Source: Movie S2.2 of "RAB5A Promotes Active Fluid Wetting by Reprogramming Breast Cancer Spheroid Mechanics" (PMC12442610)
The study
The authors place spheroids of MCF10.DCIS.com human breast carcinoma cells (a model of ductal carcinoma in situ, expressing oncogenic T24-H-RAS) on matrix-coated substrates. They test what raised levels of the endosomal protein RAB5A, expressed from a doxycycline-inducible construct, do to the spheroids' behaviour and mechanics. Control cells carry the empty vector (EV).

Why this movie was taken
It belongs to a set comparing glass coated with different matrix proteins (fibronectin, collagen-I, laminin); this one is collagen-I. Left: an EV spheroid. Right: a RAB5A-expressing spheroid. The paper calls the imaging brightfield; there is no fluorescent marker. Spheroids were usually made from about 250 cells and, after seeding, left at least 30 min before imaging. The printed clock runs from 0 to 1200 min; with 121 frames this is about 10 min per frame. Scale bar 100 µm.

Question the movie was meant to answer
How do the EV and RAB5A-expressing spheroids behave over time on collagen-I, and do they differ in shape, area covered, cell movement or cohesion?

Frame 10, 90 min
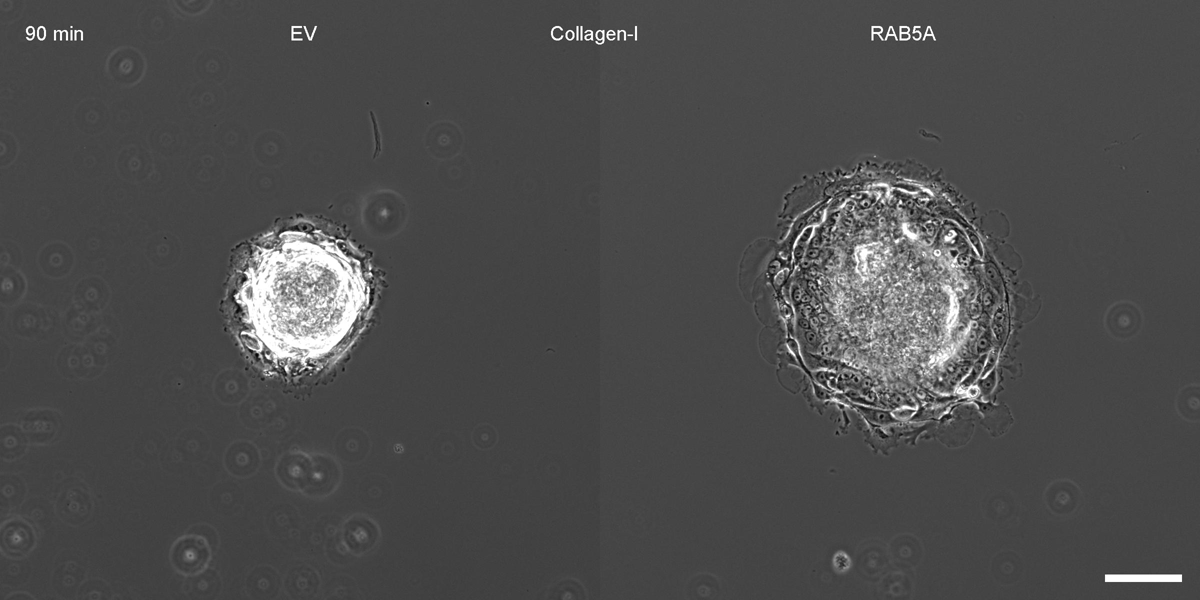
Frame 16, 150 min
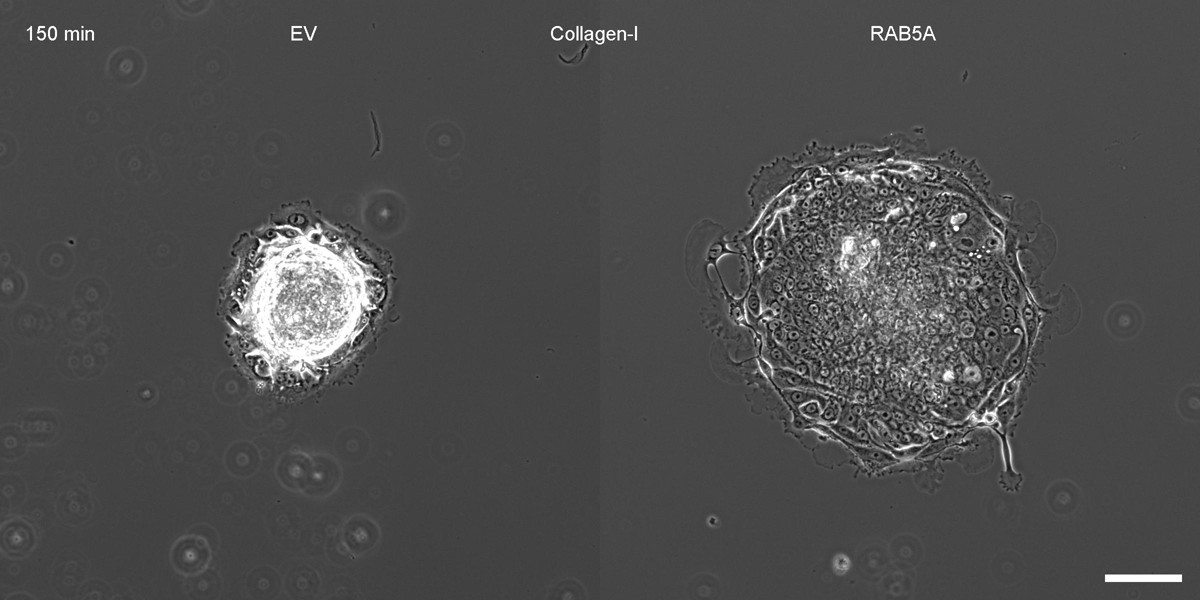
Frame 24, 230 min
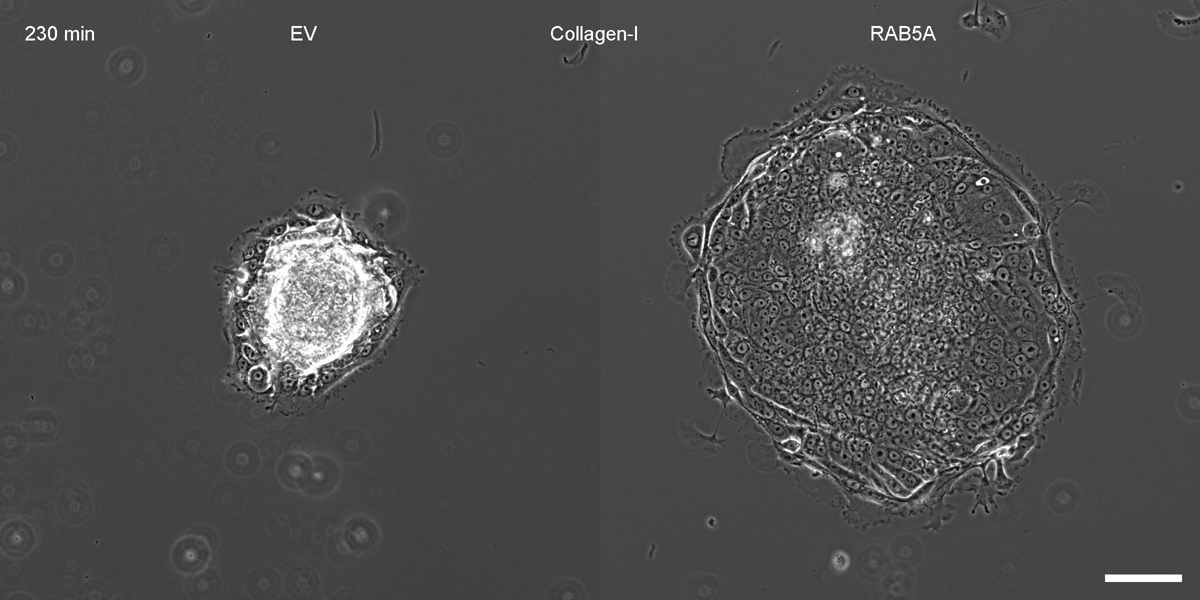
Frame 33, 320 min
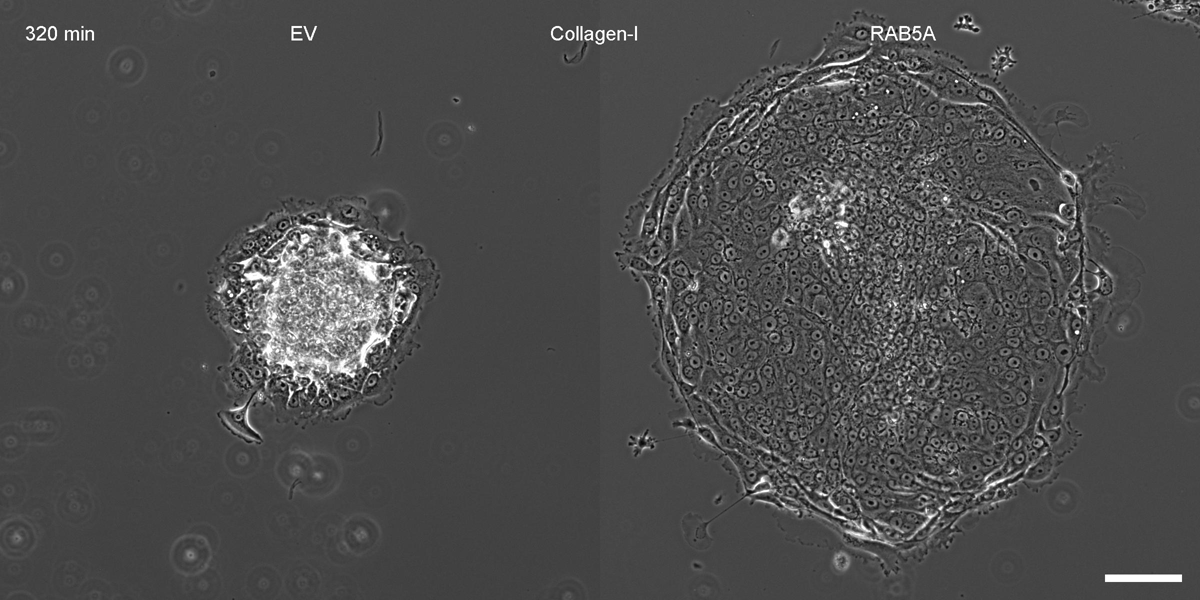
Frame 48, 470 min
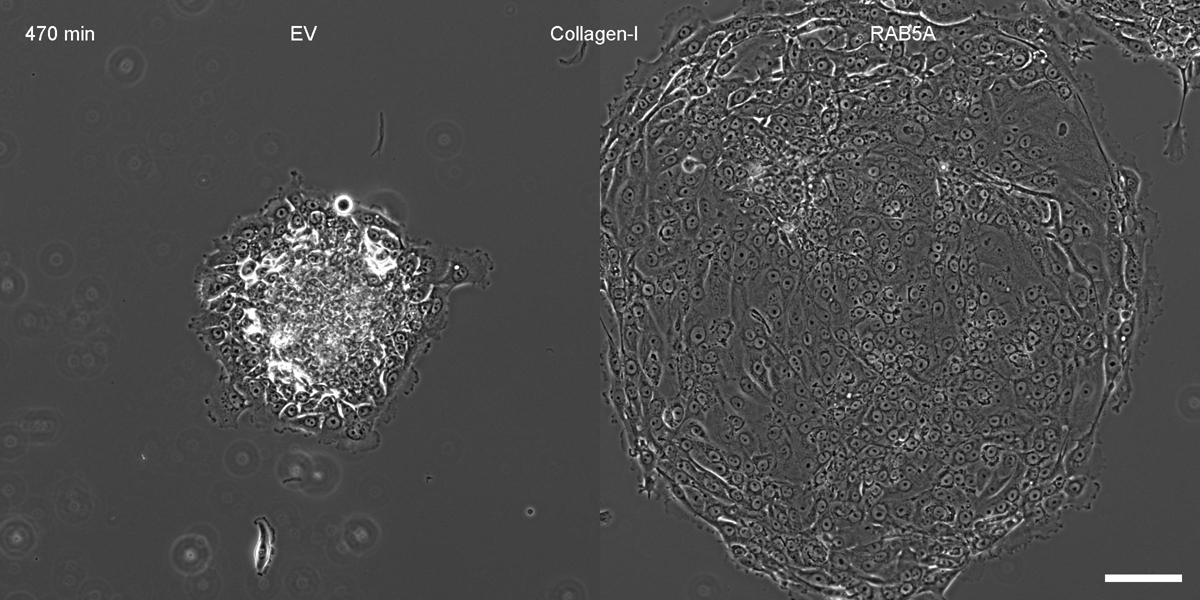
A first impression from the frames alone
Border cells appear to draw out thread-tethered lamellar pieces without a visible nucleus, which collapse to spiky remnants. Seen: crescents tens of µm wide lie beyond the border on fine threads at about 170-240 min, with no resolvable nucleus. By about 310-320 min the one beside the lower left flank is a small star-shaped remnant, which persists until the sheet reaches it at about 410 min. Similar spiky bodies lie beyond the opposite upper margin at 270-340 min, so this may recur, although those could come from the neighbouring tissue. Known: keratocyte lamellar fragments can crawl without a nucleus. Inference: fast lamellae held back by a taut border may nearly pinch off as cytoplasts, so border tension would shed lamella instead of whole cells. The notes describe one crescent but not the recurrence or the persistence of remnants.

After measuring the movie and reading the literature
Tumour sheet edge sends out nucleus-free fragments
At the rim of one fast-spreading RAB5A breast cancer spheroid, four broad flat protrusions with no visible nucleus crawled out on hair-thin threads; two shrivelled into spiky remnants and one lost its thread and crawled away.

No DNA stain exists for any separated piece, and my automatic nucleus detector failed its positive control; what follows rests on the eye and on following each piece from its origin.

RAB5A spheroids spread on collagen as a smooth-rimmed sheet. At its rim I followed five bodies being pulled outward. Four (A-D) show no nucleus and ride on a thin thread; the fifth has a plain nucleus and returns to the sheet. Piece A is part of a border cell at 130 min, hangs on a thread by 150-170 min and is a crescent about 60 x 40 µm at 230 min. It travels about 150 µm in 110 min, shrivels at 290-310 min into a star that stays still, and is absorbed when the sheet arrives. B repeats this on a thread over 130 µm long. D loses its thread at about 390 min and crawls out of view. The end of C is unclear. So shrivelling was seen in two of four, and clear release in one.

In the same movie three of three bodies leaving the EV spheroid show a nucleus as they go. That is one spheroid per condition, so the contrast is suggestive. Against my reading, nuclei are hard to see in the EV cells when they round up, B acquires a dark outline of near nuclear size at 300 min with a background-grey interior, and C and D have dark central marks.

The first reader was right to doubt the upper right spiky bodies: they come from the top, one with a thread to neighbouring tissue. With RAB5A on fibronectin about six bodies are pulled out, at least one with a nucleus; two collapse to stars and none is seen to crawl free. The other four movies opened do not show it.

The paper reports quicker adhesion turnover and a stiffer edge cable with RAB5A, which fits a lamella pulling against a held cell body. Large, fast lamellae alone could do the same; tension at the neck is untested. Its text read here, Figs 1-4 and legends do not mention fragments. The nearest paper opened describes blebbisomes, smaller blebbing bodies left behind retracting cells. What remains new is broad crawling pieces sent ahead of a cohesive tumour sheet.

To settle it: DNA and membrane dyes at 1 min intervals, with fragments counted per length of margin in EV and RAB5A, with and without blebbistatin.

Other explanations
1. Whole thin cells with an unseen nucleus: about 12%. For: failed detector, no dye, outline in B, marks in C and D, nuclei hard to see in refractile EV cells. Against: pieces are thinner than flat EV cells in which nuclei are plain, and A and B were blank before narrowing.
2. Long protrusions on retraction fibres that never separate: fits A and B until collapse, and S2.1 (threads persist); does not fit D.
3. Debris or outside cells: rejected for A, B and D, accepted for the two upper right spiky bodies.
4. Artefact: under 1%; fixed specks stay still while pieces move.
5. Larger, faster lamellae with RAB5A, or a weaker cytoskeleton, without special border tension: about 45%, not separated from the tension reading.

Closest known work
PMC11906356 (opened, keyword passages), nearest: blebbisomes, bodies up to 20 µm without a definable nucleus, joined by a membrane nanotube and released when it is severed. Same: substrate-attached piece, thread, release, no nucleus. Differs: left behind by a retracting cell and blebbing; here flat crawling crescents about 60-80 µm wide go ahead of a cohesive sheet. What is left as new is that setting, size and direction.
PMC5206284 (abstract only): model of moving lamellipodial fragments; not their release from a tissue.
PMC12341899 (abstract only): enucleated cells migrate.
Keratocyte fragments: general knowledge, no paper opened.

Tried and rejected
Automatic segmentation gave no fragment tracks. The template nucleus detector scored EV cells with nuclei 0.30-0.47, fragments 0.27-0.45 and empty background 0.30-0.34, so it failed its positive control and gives no support. S4.1 blue channel: no separated piece to test for DNA. The S2.1 EV side was checked only at low zoom plus a few close views, so no count is claimed there. Literature searches found nothing closer.

